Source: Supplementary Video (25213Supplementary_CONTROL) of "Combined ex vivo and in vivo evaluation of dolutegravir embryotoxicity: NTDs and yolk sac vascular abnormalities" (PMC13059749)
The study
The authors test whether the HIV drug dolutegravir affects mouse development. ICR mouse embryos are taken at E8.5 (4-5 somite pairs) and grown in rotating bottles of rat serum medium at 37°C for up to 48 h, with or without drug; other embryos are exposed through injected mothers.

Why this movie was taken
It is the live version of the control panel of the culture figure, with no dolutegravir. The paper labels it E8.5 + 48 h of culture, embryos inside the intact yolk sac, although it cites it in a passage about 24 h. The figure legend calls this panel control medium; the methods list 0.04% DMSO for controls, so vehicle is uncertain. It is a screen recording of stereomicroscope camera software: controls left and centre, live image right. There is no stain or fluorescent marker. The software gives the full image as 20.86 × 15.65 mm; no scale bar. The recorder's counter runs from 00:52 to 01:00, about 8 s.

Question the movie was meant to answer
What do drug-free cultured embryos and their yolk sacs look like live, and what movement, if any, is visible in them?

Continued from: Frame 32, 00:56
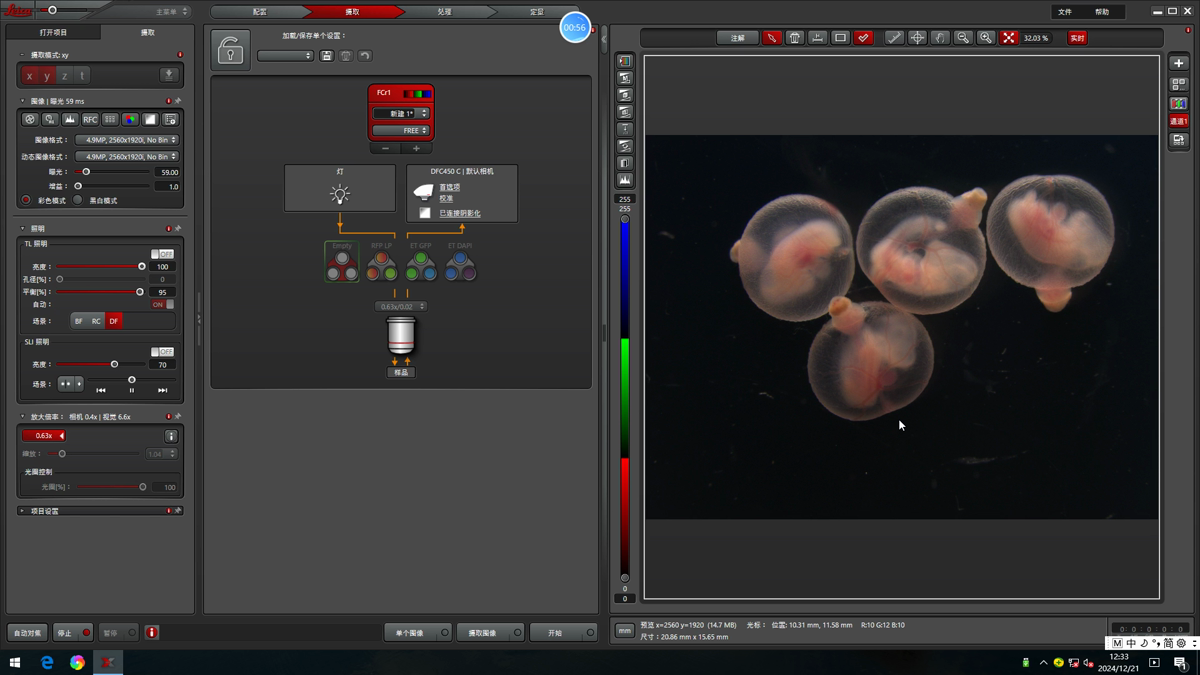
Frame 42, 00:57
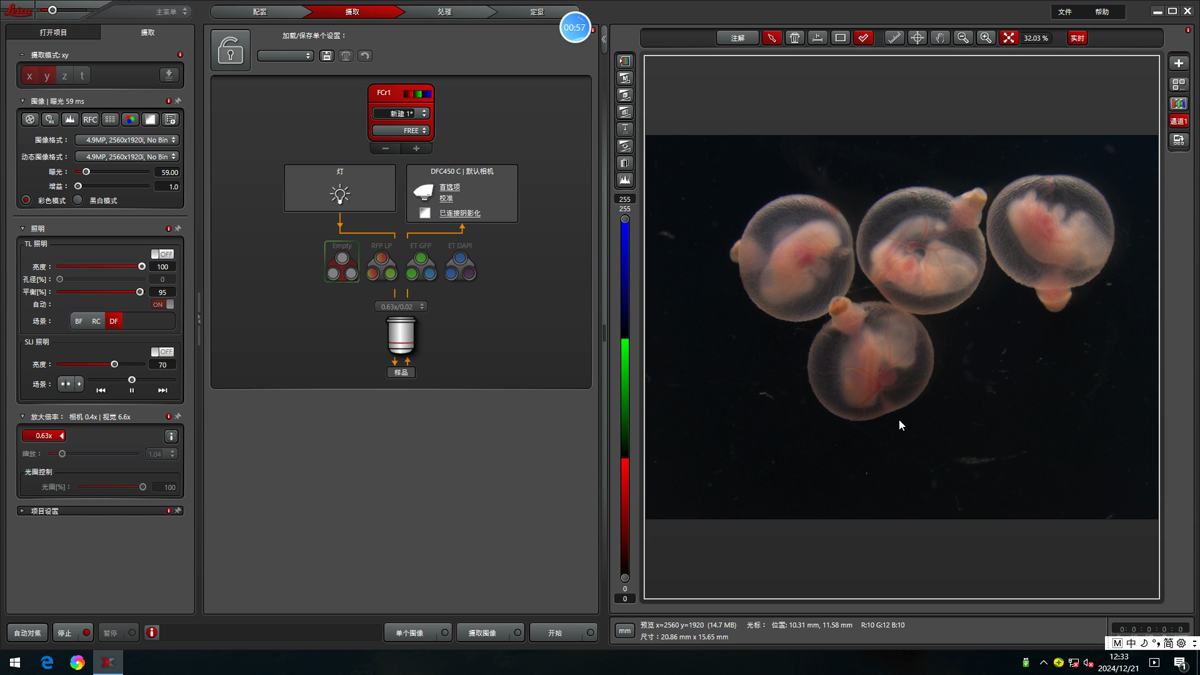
The leftmost embryo's heart probably completes a slow fill and empties. The pale rounded lobe beside its red core goes on deepening, with its rim spreading, and then returns within about 0.3 s, while the red core, trunk and sac wall change much less. A chamber that fills through a missed or delayed beat and then contracts would do this. Weaker flickers at roughly half-second spacing suggest ordinary beats around that pause, but they are close to the noise.

The upper-middle and upper-right hearts continue their faster alternation between two chambers. The upper-middle inner spot fills twice, and the upper-right lobe empties and fills again between those beats. The two hearts are thus out of step, as expected for separate embryos with separate pacemakers. The lower embryo's bulge stays full and does not contract, so the return of its darker colour is the end of a slow refill, not a new beat. No blood is seen moving through vessels.

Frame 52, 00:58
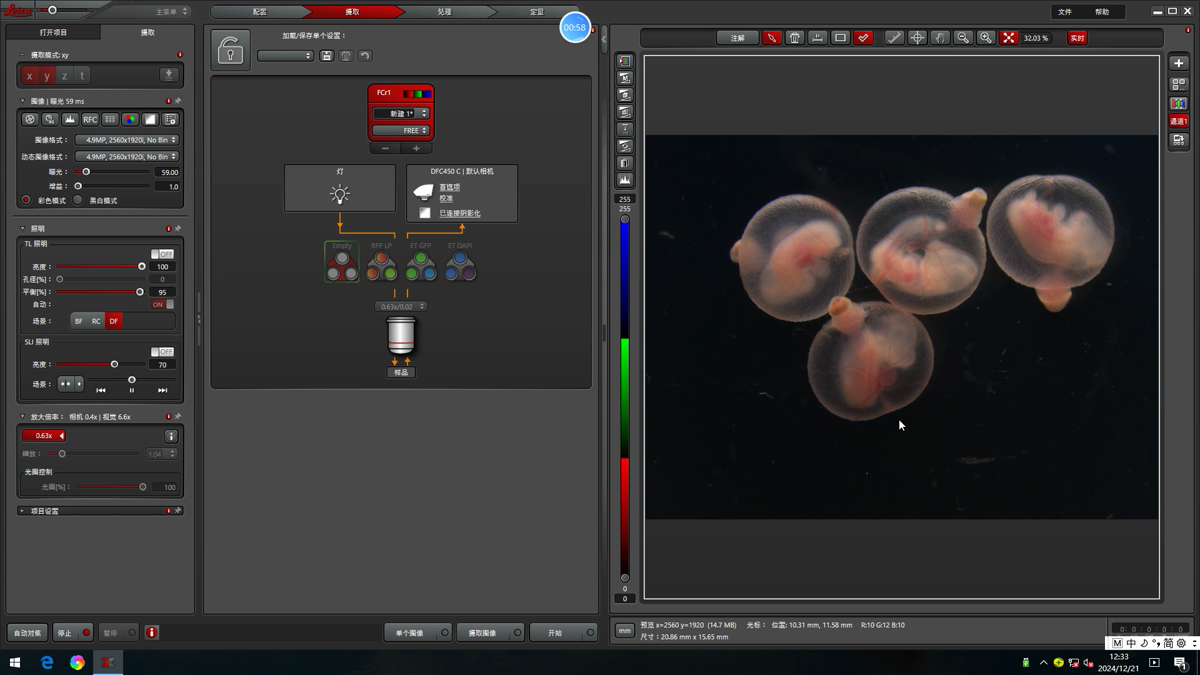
The upper-right and upper-middle hearts go on beating strongly. The upper-right lobe darkens and widens as the red area beside it lightens, then pales as that area reddens, so blood is probably exchanged between two chambers. In the upper-middle embryo, the inner spot is full at first, empties, fills once more and ends pale, with the outer spot doing the reverse. The leftmost embryo's heart region shows only small pulses, less secure than these. The lower embryo's bulge stays evenly dusky red throughout, with no contraction, so its heart is in a long pause.

Strong, forward pumping would matter to the sac too: in other mouse work, flowing, red-cell-laden blood remodels the yolk sac's capillary plexus into larger and smaller vessels [PMC4138559]. The fine lines visible here are consistent with a vascular network, but no moving blood is resolved, so perfusion remains an inference. The trunks and sacs stay still.

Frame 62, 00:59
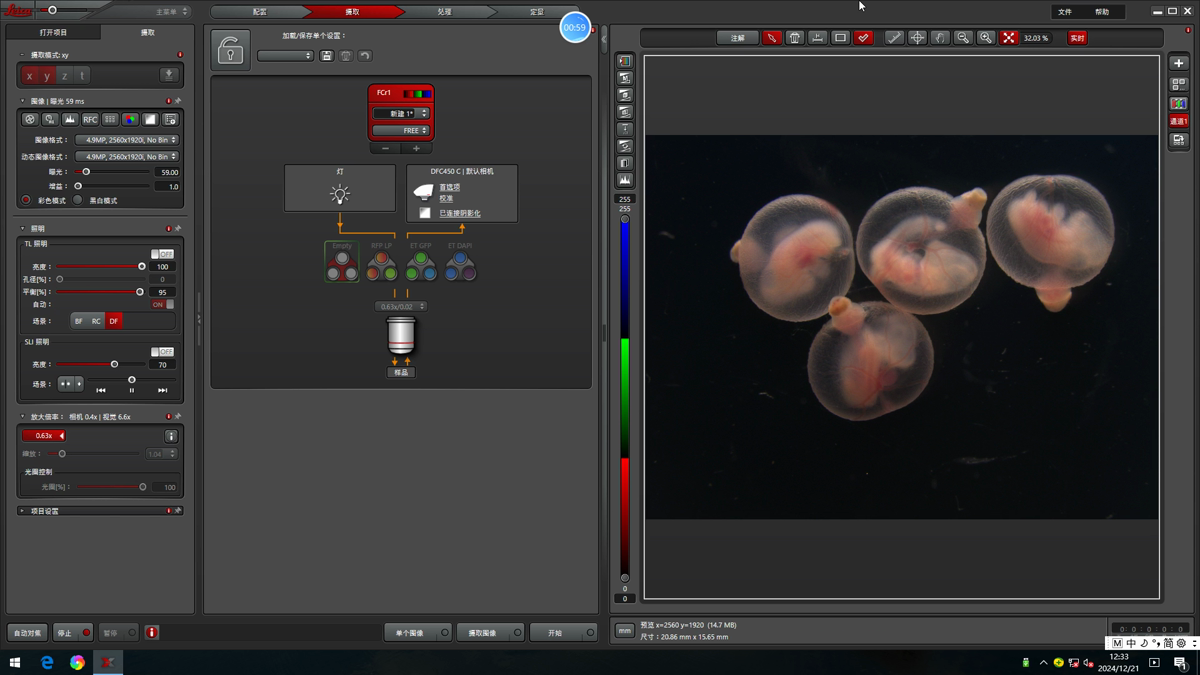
Each heart keeps its own beat. The upper-middle and upper-right ventricle-like chambers now fill at almost the same moments, twice each, although at 00:55-00:56 the upper-right one filled a few tenths of a second ahead. The faster upper-right heart has gained about one whole beat on its neighbour. Hearts that drift past each other in this way must be driven separately, each by its own pacemaker cells, and neither lighting nor image refresh could produce it.

Within each heart the two blood-rich areas still alternate, one paling as the other fills, as expected if primitive red cells pass from one chamber to the next. The leftmost embryo's heart shows faint pulses only. The lower embryo's bulge stays full and still, several seconds after its one contraction. Trunks, fine vessels and sac walls stay in place, and no blood is seen moving through the vessels, so these beats show cardiac contraction without demonstrating circulation to the sac.

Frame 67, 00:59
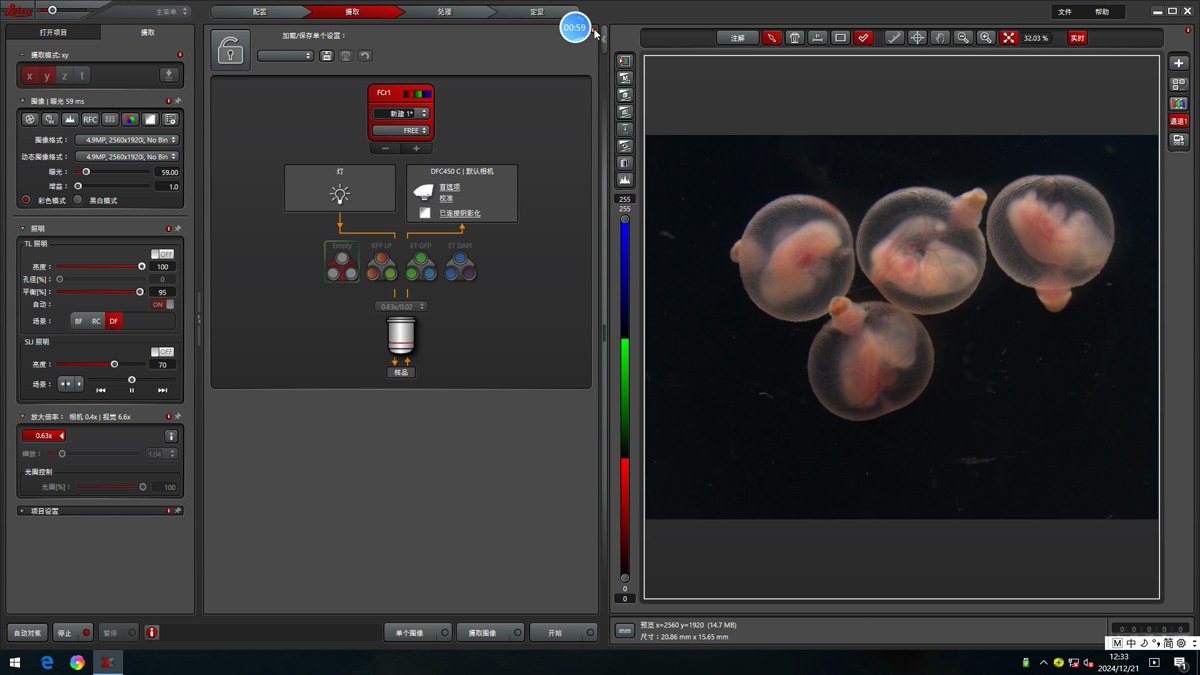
The upper-middle and upper-right hearts both run into another beat. In the upper-middle embryo the outer spot is full while the inner one is pale, then the outer spot fades as the inner one gathers into a rounded, blood-filled form. The upper-right lobe darkens at nearly the same time, as the red area beside it lightens. Primitive red cells are probably moving from atrium to ventricle in each, while trunks, branching vessels and sac walls hold still. The leftmost embryo's heart shows only faint variation, and the lower embryo's bulge remains full without contracting.

Temperature could influence what is seen. In cultured mouse embryos, yolk sac circulation diminishes rapidly on cooling [PMC10435082], and cardiac ion channels and calcium handling depend on temperature. The lower heart's long pause might come from cooling or handling, but its neighbours share the dish and keep beating, so poorer condition of that embryo is also possible. Dolutegravir-treated embryos would need filming at matched temperature and time.

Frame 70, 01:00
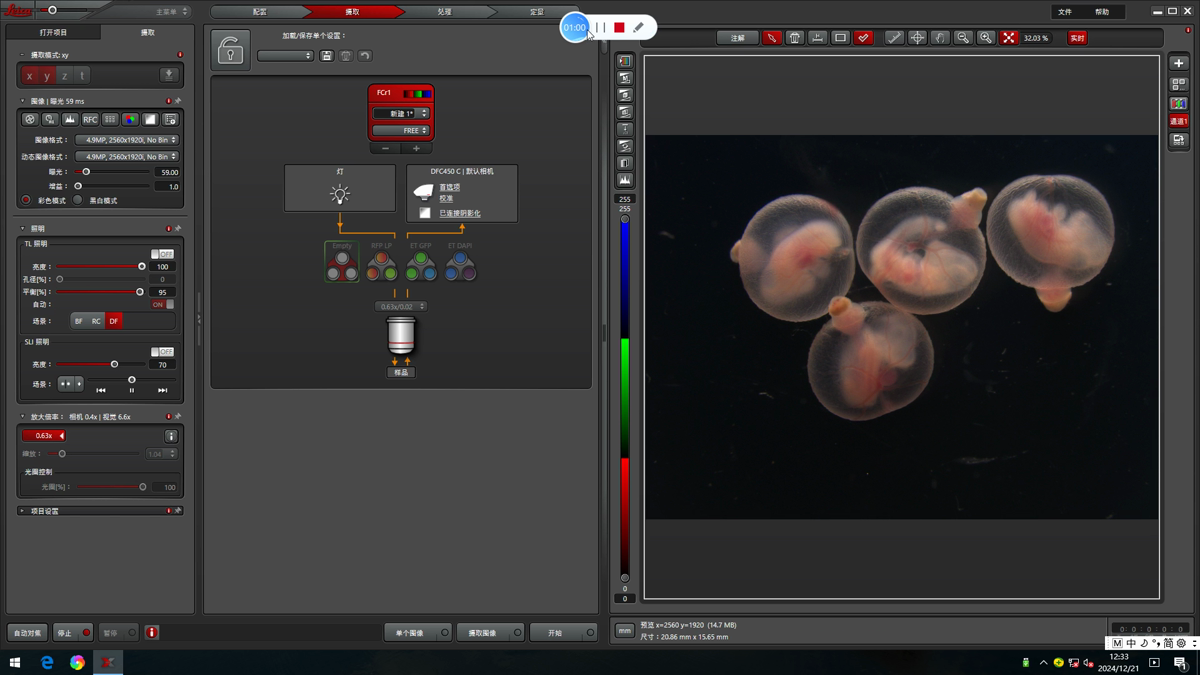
The upper-middle embryo's heart finishes its beat: the inner, probably ventricular spot empties and stays pale while the outer, probably atrial spot reddens again, ready for the next. In the upper-right embryo the rounded lobe is likewise pale and narrow while the area beside it fills. The leftmost embryo's pale lobe begins to deepen slightly, and the lower embryo's bulge does not change.

Over the recording so far, these drug-free embryos keep curled bodies inside closed, distended sacs with fine vessels. The upper-middle heart has beaten at about 92 per minute and the upper-right at about 103, close to rates in other cultured mouse embryos: about 109 per minute at E9.5 [PMC3229565] and 1.5-2 per second at E9.25 [PMC7403774]. The lower heart has contracted only once. Uneven image timing prevents fine judgement of rhythm. Blood flow to the sac is still unseen, and beating alone is a poor health test, because even moribund embryos may keep a heartbeat [PMC10435082].

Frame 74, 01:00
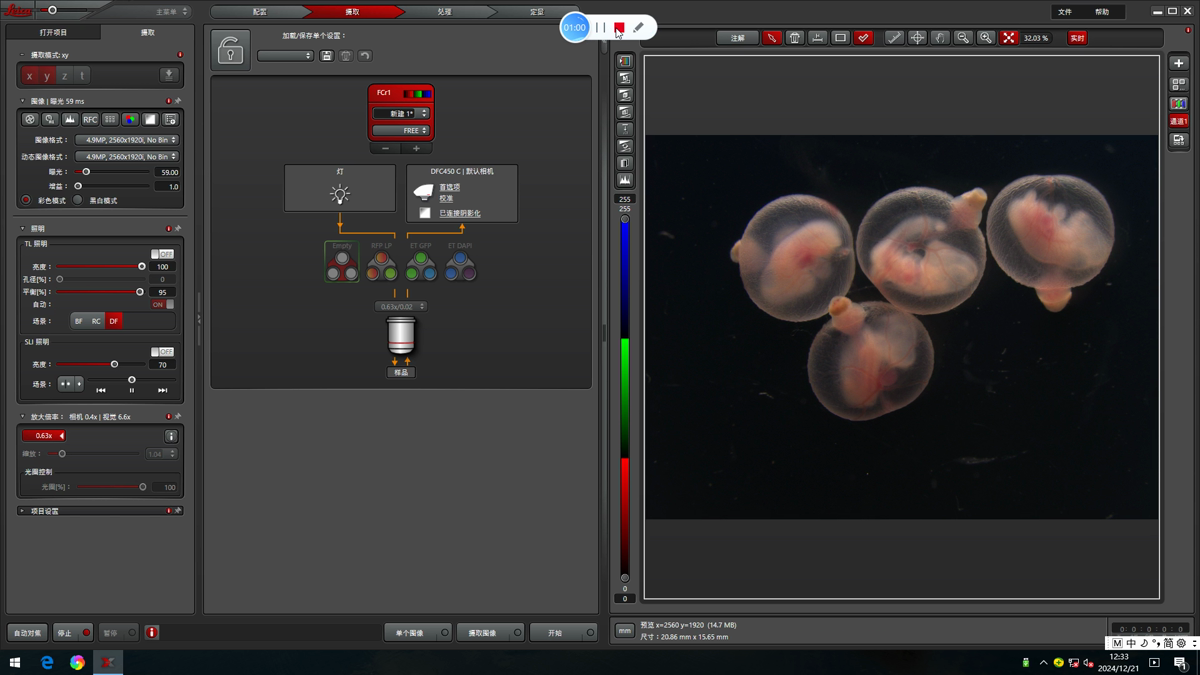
The upper-middle and upper-right hearts each complete one more beat while the clock still reads 01:00. In the upper-middle embryo the outer spot pales as the inner one, nearer the centre of the curl, fills into a rounded body; then the inner spot empties and the outer one reddens again. This repeats the earlier exchange, so blood is probably passing between neighbouring chambers, atrium then ventricle, rather than filling and leaving just one. The upper-right lobe fills and pales in the same way against the red area beside it.

The leftmost embryo's pale lobe deepens and spreads steadily to the last view, a second long fill like the one at 00:55-00:56, but no emptying is caught. Its heart probably has pauses between otherwise faster beats. The lower embryo's bulge stays full and still, about 6 s after its only contraction. The recording ends with the sacs intact and no blood seen flowing through their vessels.

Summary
Each conceptus is a mouse embryo living inside its visceral yolk sac, whose endoderm absorbs nutrients and whose mesoderm makes primitive red cells and vessels. The heart should pump those cells between embryo and sac. At 00:52-00:53 a handling tool crosses the field and shifts the leftmost conceptus, so the early large changes are not biological. From 00:53 four closed, distended sacs, about 5 mm across, hold curled embryos that have probably completed axial turning. Fine vessels cross the trunk or overlying sac.

The bodies and sacs then stay essentially still while the hearts differ. The upper-middle and upper-right hearts beat throughout, at about 92 and 103 per minute. In each, two blood-rich areas alternate, one paling as the other fills, probably atrium and ventricle. The lower heart contracts once at 00:54, refills over about a second and then stays full for the remaining 6 s. The leftmost heart shows faint pulses and two slow fills, at 00:55-00:56 and 01:00. No blood is seen moving along vessels.

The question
Largely answered. Drug-free embryos are pale and curled, with blood in the heart region, inside taut, translucent, intact sacs with fine vessels and a probable ectoplacental cone. Their clear movement is heartbeat: certain and repeated in the upper-middle and upper-right embryos, a single contraction in the lower and weak in the leftmost. The two steady rates are close to those of other cultured mouse embryos near this stage, about 109 per minute at E9.5 [PMC3229565] and 1.5-2 per second at E9.25 [PMC7403774]. Sac circulation, the better index of health in culture, is not resolved, and a heart may beat even in a moribund embryo [PMC10435082]. Uneven image timing limits judgement of fine rhythm, and without treated embryos the movie says nothing about dolutegravir's effect.

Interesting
The control hearts are not uniform. Two beat steadily, the leftmost seems to pause and the lower contracts once in about 7.5 s. Cooling or handling may have slowed some hearts, or those embryos may be in poorer condition. Confidence is high for the lower heart's single contraction, moderate to low for the leftmost pauses and low for the cause; longer filming at 37°C, with sac circulation scored, would distinguish these. A heartbeat comparison with treated embryos needs this control spread.

The upper-right heart runs faster than the upper-middle one: it leads by a few tenths of a second at 00:55-00:56 and by 00:58-00:59 has gained about one whole beat. This shows independent pacemakers and excludes a shared lighting change. Confidence is high.

Paired areas swapping blood in both strong hearts suggest ordered contraction of two chambers. The area that fills briefly is probably the ventricle, loaded by the atrium, which holds blood for more of the cycle. Confidence is high for the alternation, moderate for chamber names; magnified fast imaging or a cardiomyocyte calcium reporter would test them.

The sac walls show fine lines and local blood-coloured patches but few obvious large vessels. Remodelling, which depends on flow in other mouse work [PMC4138559], may be incomplete, or low magnification and lighting may hide the vessels. Confidence is moderate for the appearance, low for its cause; PECAM1 staining and red-cell tracking would distinguish these.

